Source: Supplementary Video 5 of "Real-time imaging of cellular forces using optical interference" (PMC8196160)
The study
The authors introduce WARP, a force-imaging method. Cells grow on a soft elastic layer between two semi-transparent gold mirrors; reflection images at two rapidly alternating wavelengths are converted into maps of how far the top mirror is displaced. They apply it to fibroblasts, macrophages and cardiomyocytes.

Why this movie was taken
It is part of the high-speed work on primary cardiomyocytes from newborn C57 mice, cultured on a fibronectin/gelatine-coated chip; no drug treatment is mentioned. Left: false-colour displacement map seen from above. Right: the same data as a 3D surface with exaggerated height. The cells themselves are not shown or labelled, only the displacement of the surface beneath them. Colour bar: displacement in nm, from -30 (black/purple, drawn as dips) to +30 (yellow/white, drawn as bumps). Spatial Fourier filtering was applied to remove the broad, strong deformations of the main periodic contractions. Acquired at 100 fps, played 10-fold slower; printed clock 0.00 to 1.00 s. Scale bar 20 µm.

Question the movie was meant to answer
Once the broad contraction pattern is filtered out, what displacement, if any, remains under the cells during the beating cycle, where is it, and how does it change over time?

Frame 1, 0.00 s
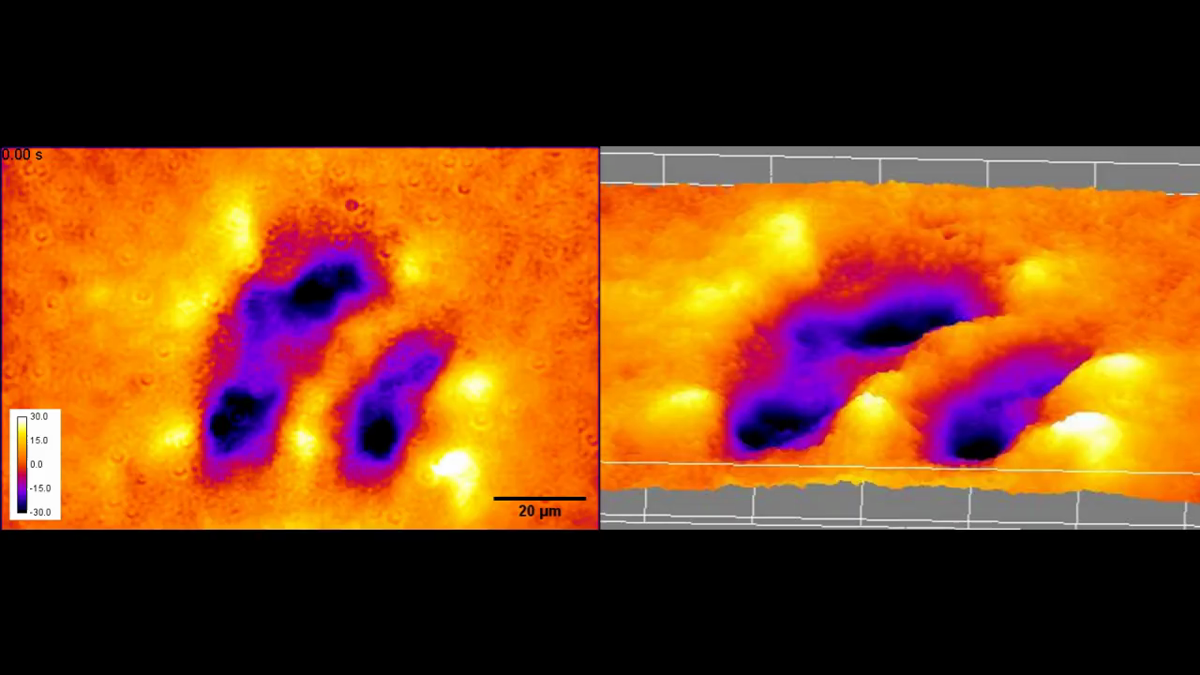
Cardiomyocytes are pressing and pulling on the elastic layer beneath them, leaving a residual pattern of local pushes and pulls once the broad beat deformation is filtered out. Two processes could make it. In a beat, an action potential raises cytosolic calcium, myosin pulls on actin in the sarcomeres, and myofibrils pass tension through costameres and focal adhesions to the fibronectin/gelatine surface. In moderately activated muscle, sarcomeres can also oscillate at steady calcium and pass the oscillation to their neighbours as a wave: spontaneous oscillatory contraction, or SPOC (PMC7532212). The study's caption reads this residual as SPOC in the resting phase. In other adherent cells, tension typically lifts the substrate at peripheral adhesions while the cell body is pressed down.

The opening map fits that balance. Two elongated zones are indented, a long curved one with a deep pit toward each end and a shorter one with a single pit; the pits reach the -30 nm limit of the scale and may be deeper. Raised patches flank them, the strongest beside the shorter zone, and are probably anchoring sites. Cell outlines are not shown, so the curved zone could be one cell or two, and the filter may exaggerate the raised rims.

Unfiltered beats elsewhere in the study move the surface by hundreds of nanometres, so this is a small remainder. One frame cannot reveal its phase; whether the sites pulse together or hand load along is the test.

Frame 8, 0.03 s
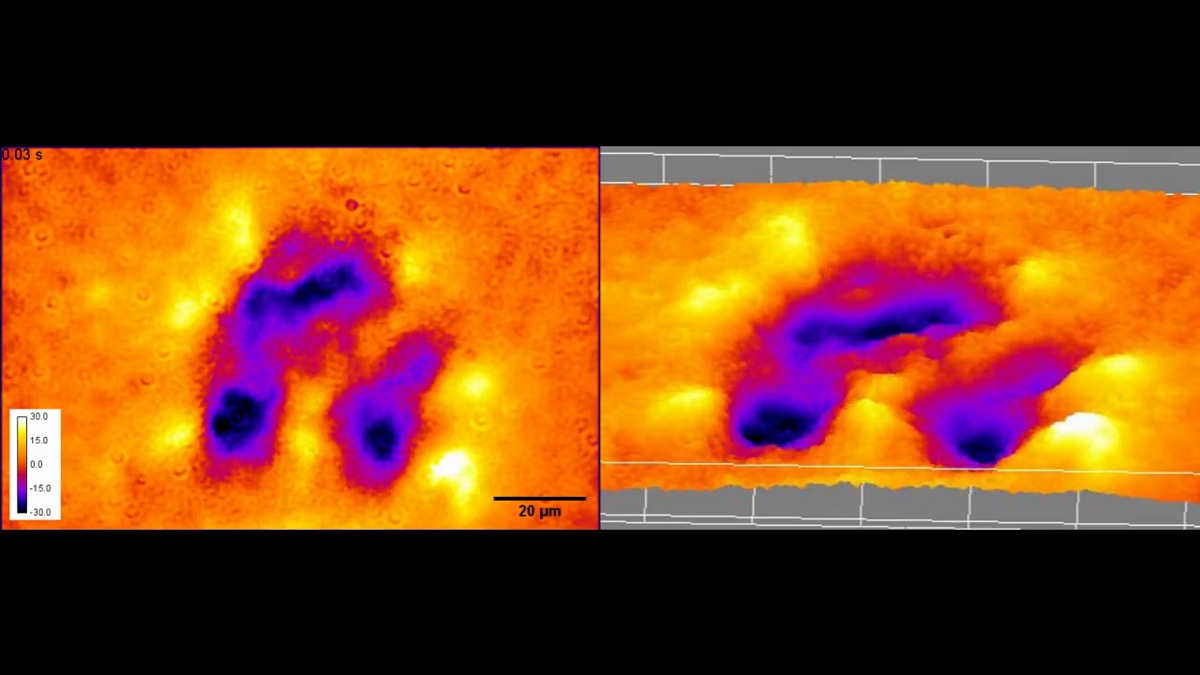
The cardiomyocytes are redistributing force beneath them within about 30 ms, so part of the residual pattern is dynamic rather than fixed resting tension. The inner pit of the long zone narrows and becomes shallower, as does the pit of the shorter zone. Meanwhile the raised bridge between them sinks, and a small patch on the outer side of the long zone rises. The long zone's other pit and the strong outer lifts barely change, so the cells probably keep their anchorage while load shifts internally.

Such speed fits calcium-controlled actomyosin; focal adhesions usually remodel over seconds to minutes. Myofibrils may be shortening and moving the cell body or nucleus, which would shift where it presses. The two zones change almost together, consistent with electrical coupling or a shared cell, but mechanical coupling through the layer could also do this.

Shallower pits alone do not prove relaxation: contraction onset could also redistribute load, and incompletely filtered beat deformation may contribute.

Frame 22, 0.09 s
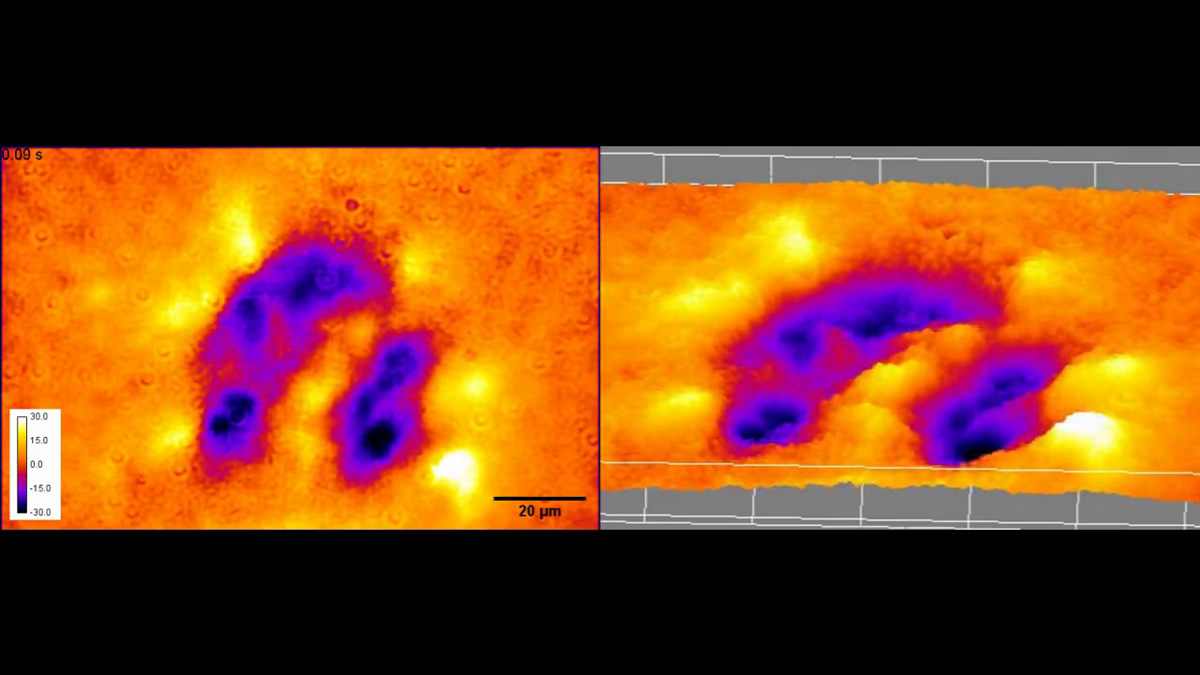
The cardiomyocytes are moving load away from the two ends of the long zone, into its middle and into the shorter zone. The shorter zone's pit keeps shallowing until about 0.05 s, then reverses and by 0.09 s is again at the scale limit, with a second pit at its other end and an indented strip joining them. The long zone loses depth at both ends, its outer pit last, while the strip along its middle deepens by about 8 nm and the small outer-side rise sinks again. Between the zones, the sunken bridge rebounds into a continuous ridge.

The outer lifts hardly move, so anchorage still looks stable while force is rerouted inside it. Probably myofibrils in different regions are shortening or relaxing out of step, tilting or thickening the cell body and moving where it presses. Because the middle of the long zone gains load along with the shorter zone, the boundary between rising and falling load runs through the long zone as well as between the zones, which favours regional control within cells over two cells beating with different timing.

A reversal within tens of milliseconds, out of phase a few tens of micrometres away, is what SPOC would produce, but unequal recruitment during one beat would also fit.

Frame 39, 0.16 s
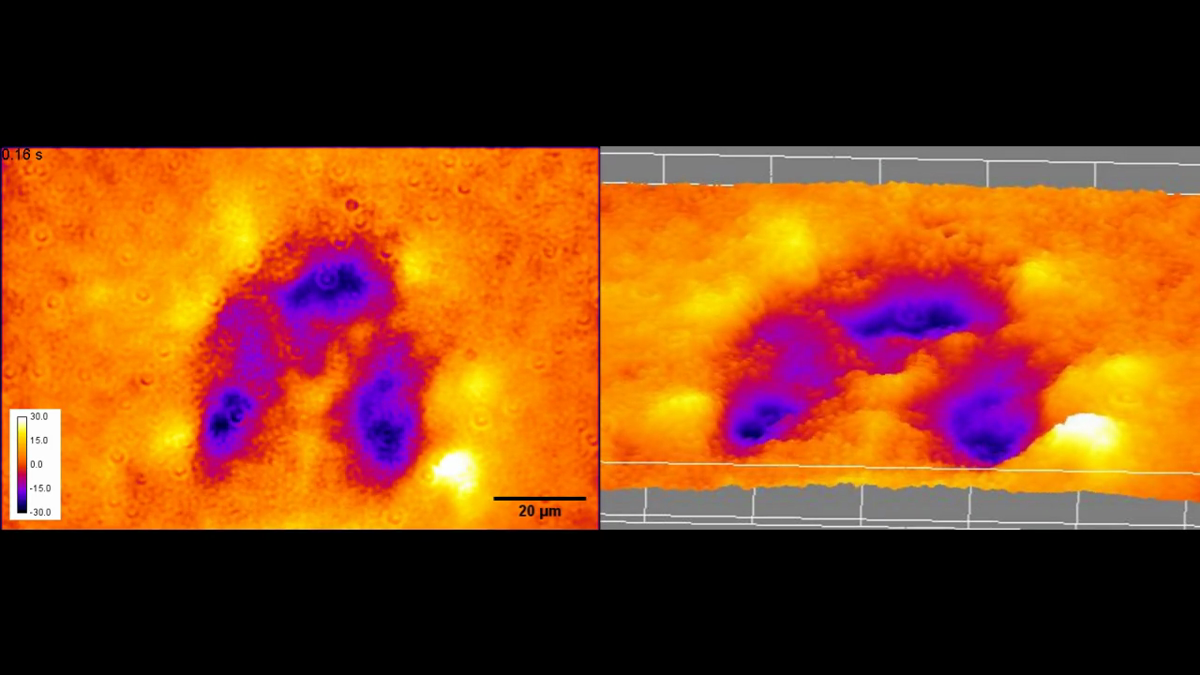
The cardiomyocytes are unloading region by region, and the load appears to travel. In the shorter zone the outer arm goes first, rising from about -15 to -5 nm between 0.10 and 0.16 s, while the middle and the end beside the strongest lift stay near -26 nm; its separate pits blur into one broad depression. In the long zone, the middle of the arc holds its pit until about 0.13 s, then loses over 10 nm in 30 ms, while the inner end, shallowest near 0.12-0.14 s, deepens again into a compact pit. The outer pit shrinks and the ridge between the zones sinks.

One region letting go as the next holds or gains is expected if shortening passes from sarcomere to sarcomere along the myofibrils. In warmed neonatal rat cardiomyocytes, contraction does propagate along five neighbouring sarcomeres in about half of a roughly 7 Hz cycle (PMC7687892). Ordinary relaxation, with calcium reuptake and cross-bridge detachment finishing earlier in some bundles than in others, would also unload the cell unevenly, and the re-forming inner pit could be the cell body settling as neighbouring myofibrils lengthen.

Several outer lifts now weaken modestly while the strongest persists, so the anchorage sites stay put but their load is less constant than I suggested.

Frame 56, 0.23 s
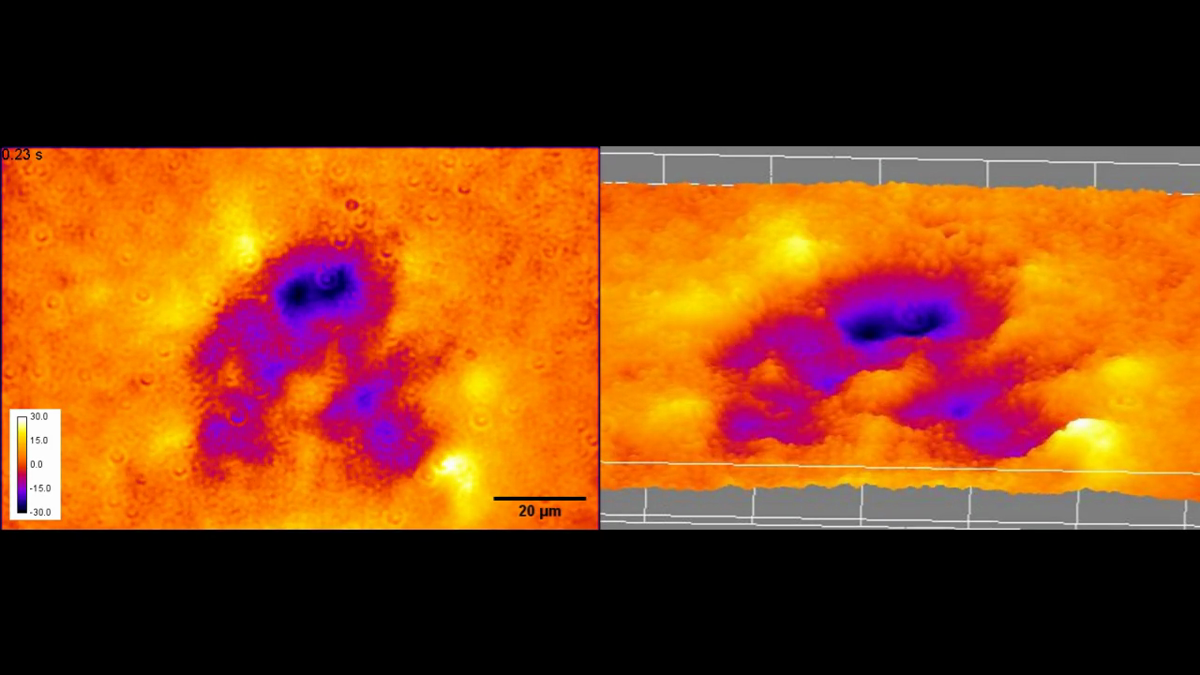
The cardiomyocytes are concentrating their push at the inner end of the long zone while unloading elsewhere. That inner pit deepens and spreads toward the middle of the arc until about 0.20 s, then draws back into a compact, two-lobed pit still near the scale limit. The outer pit holds until about 0.19 s and then loses half its depth within some 40 ms. The shorter zone splits into two pits, and the end beside the strongest lift now unloads, from about -27 to -19 nm, with the lift shrinking from about 26 to 20 nm alongside it, as expected if pull and push there relax together.

The unloading front in the shorter zone has therefore swept from the outer arm to the opposite end: it crosses -20 nm near 0.13 s at one place and near 0.22 s about 15 µm further on, roughly 0.2 mm/s. A travelling SPOC-like wave would do this. Calcium waves in damaged rat cardiomyocytes run at a similar 0.12-0.19 mm/s (PMC9842683), so the speed alone does not tell which, and bundles that simply relax at different times remain possible.

A lift near the inner end of the long zone sharpens slightly, which favours locally sustained tension there over passive settling.

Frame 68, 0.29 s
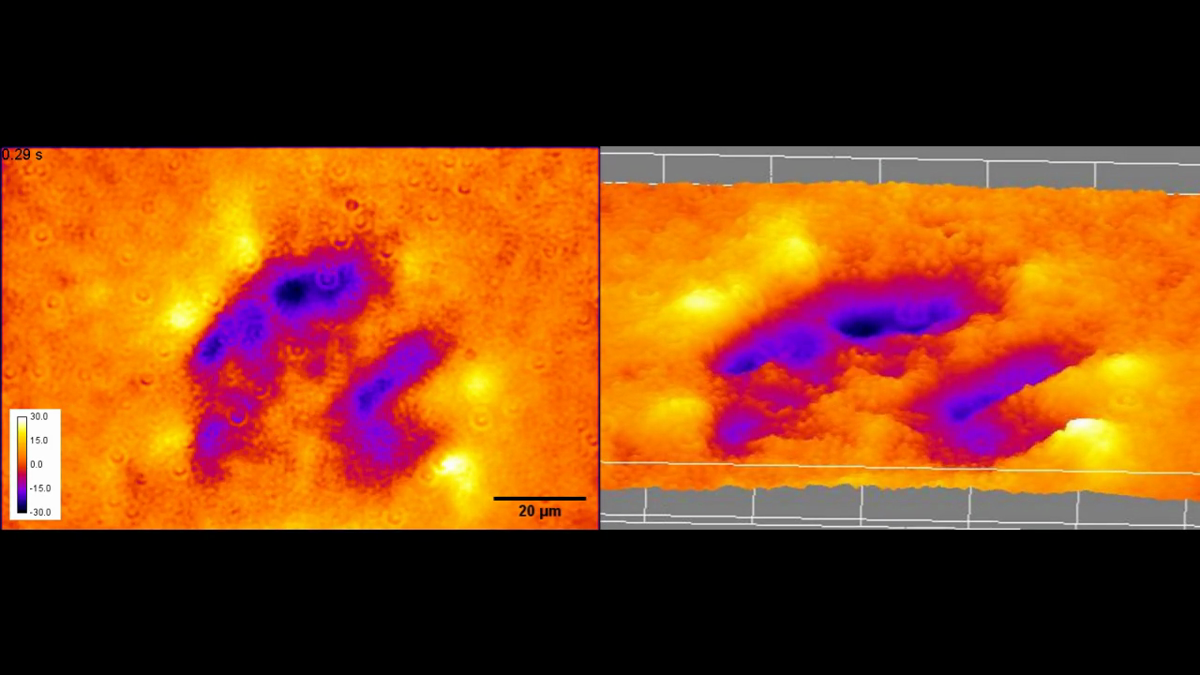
The cardiomyocytes reload along narrow lines without pausing, so the unloading was not a simple run-down to rest. The outer edge of the long zone's middle, emptied to about -5 nm near 0.20 s, is already deepening at 0.23 s and reaches about -23 nm by 0.29 s, and a lift just outside it grows from 12 to 18 nm. The outer arm of the shorter zone, nearly flat at 0.22 s, follows within about 20 ms to -18 nm, forming a straight strip about 20 µm long with the pit nearest it. The inner pit loses its second lobe but keeps its deepest point, the outer pit barely changes, and the depression inside the arc drains away.

This is a local event rather than a whole-cell beat: the other lifts, including the strongest, hardly respond. A lift growing beside a deepening strip fits a local increase in pull at an adhesion, balanced by push under the neighbouring cell body. Myofibril bundles aligned with these strips are probably taking up tension again some 0.2 s after they were last loaded, which is how SPOC between beats should look. A spontaneous local calcium release, elastic recoil or a filtered remnant of the main beat could also do it.

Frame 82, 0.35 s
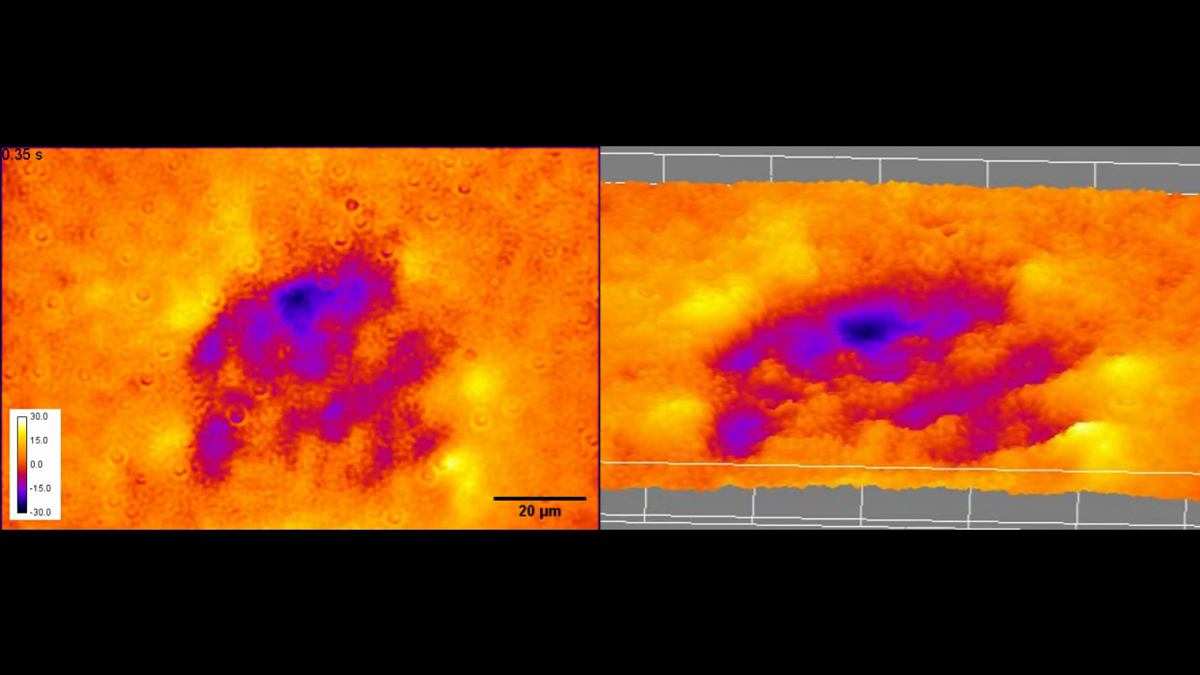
The cardiomyocytes are releasing the narrow line loads they had just built, so that reloading was a local transient lasting about 0.1 s. Unloading is staggered: the shorter zone's strip and the indentation running from the inner pit to the arc's tip start to shallow by 0.31 s. The strip along the middle of the long zone holds until about 0.32 s, then loses about a third of its depth by 0.35 s. The lift just outside that strip fades with it, supporting a local pull-push pair; the strongest lift, beside the shorter zone, also weakens.

Probably cross-bridges are detaching in separate myofibril bundles at slightly different times. That lag is only 10-20 ms, so one trigger with unequal relaxation remains possible, as do bundles oscillating with a small phase difference. A rise and fall within about 0.1 s is in the range of the fast sarcomere oscillations seen in warmed neonatal rat cardiomyocytes, near 7 Hz on top of a slow calcium rhythm of about 1.4 Hz (PMC7687892).

The inner pit persists and spreads into the hollow of the arc, perhaps as the cell body broadens or settles there; a shallow outer pit also remains. A passing elastic recoil or filtered remnant of the main beat could still mimic this sequence.

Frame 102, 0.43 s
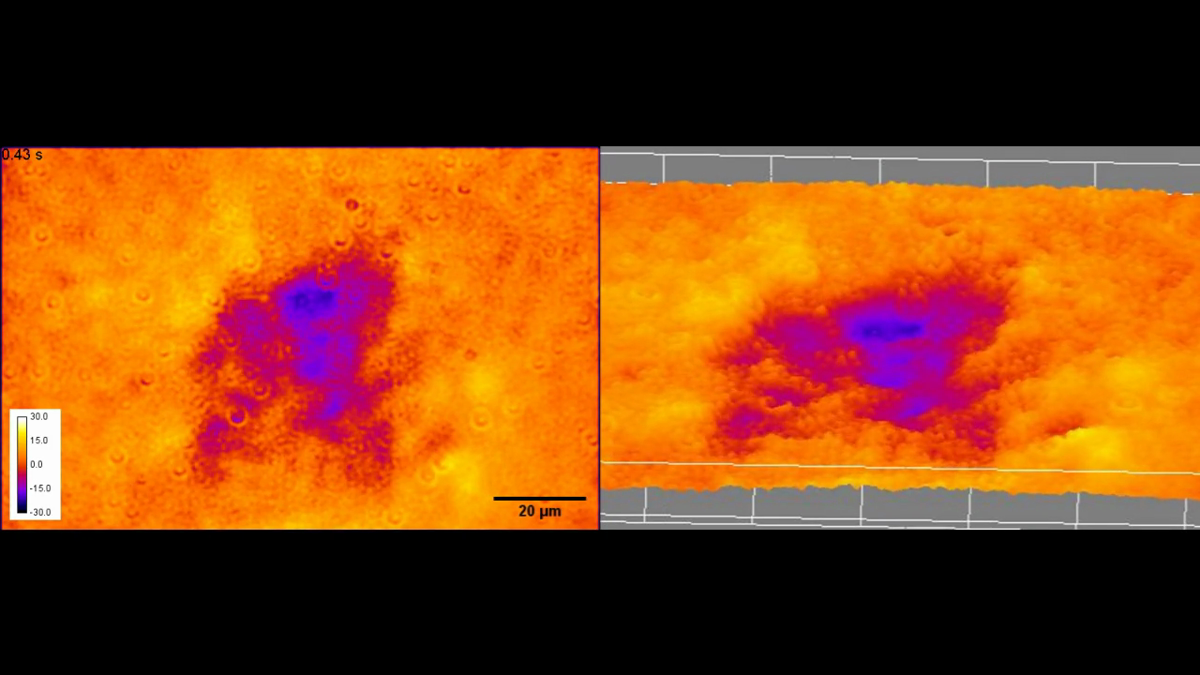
The cardiomyocytes are losing their peripheral pull and gathering the remaining push into a compact central area, which fits continued relaxation. The outer part of the shorter zone's strip fades by about 0.40 s and the outer pit is only a shallow remnant. The lifts around the cells also flatten, including the strongest one, as expected if tension on the anchorage sites falls.

The inner pit is less fixed than I suggested. It stretches toward the arc's tip by 0.37 s, and its deepest point shifts roughly 10 µm that way by 0.40 s, then returns as the tip unloads, ending shallower. The nucleus is unlikely to slide that far and back so fast, so myofibrils are probably handing load along the cell. A shift of about 10 µm in a few tens of milliseconds is similar in speed to the unloading that swept the shorter zone, so a small SPOC-like wave running through the quieter cell is a good candidate.

Meanwhile the ridge between the zones sinks into a column of indentation joining the inner pit to the shorter zone's near end. This favours one continuous cell body or tightly coupled neighbours, though filtered remnants of the main beat could also merge the zones.

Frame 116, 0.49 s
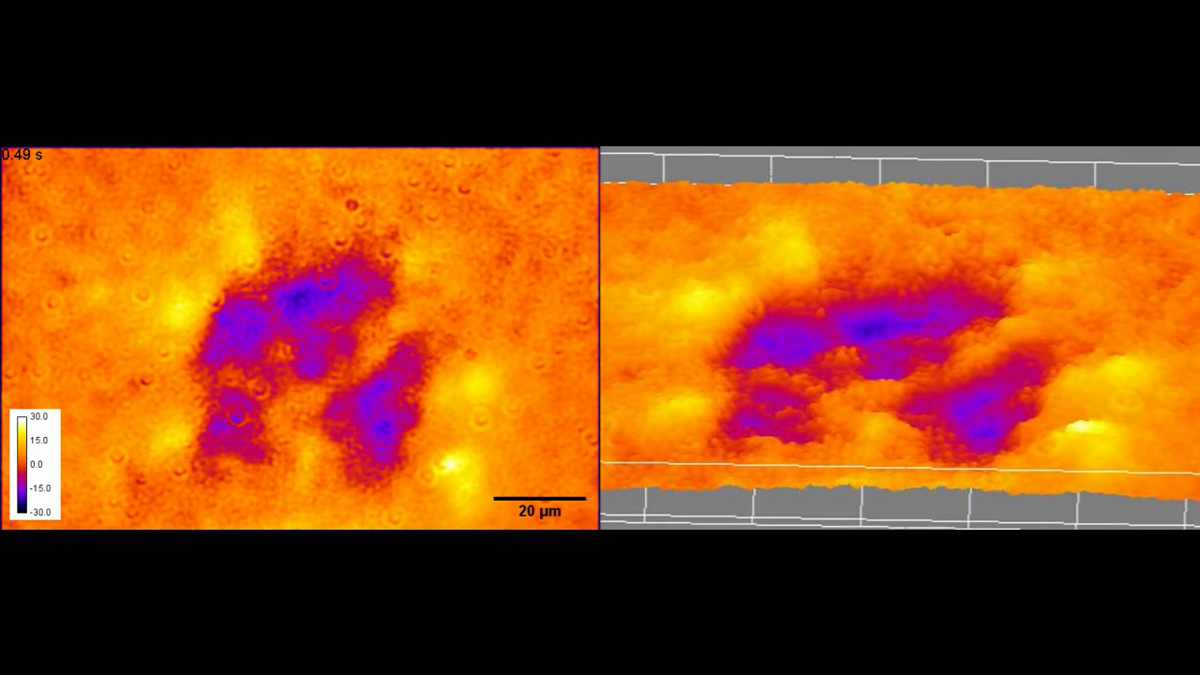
The cardiomyocytes leave a quiet phase and reload abruptly and almost everywhere at once. Until about 0.47 s the pattern is nearly steady apart from the inner pit, which deepens slightly to about 0.45 s and then eases. From 0.48 s the shorter zone starts to re-form, and within about 10 ms it is again a separate depression. The middle of the long zone deepens, the ridge between the zones rises and cuts the central column, and every lift around the cells grows, most strongly beside the shorter zone.

This differs from the small line loads near 0.29 s, which raised only some lifts. Sites some 60 µm apart start within about 10 ms of one another, a spread of several millimetres per second, far faster than the 0.2 mm/s sweeps seen earlier. That points to a shared electrical trigger that releases calcium in many sarcomeres at once, so this is probably the onset of a beat that the spatial filter has not fully removed. Mechanical coupling through the layer, or many sarcomeres oscillating in phase, could contribute.

Pull returns at familiar sites, so the adhesions probably persist between beats. The opening pattern, with similarly strong lifts, now looks more like contraction than resting tension.

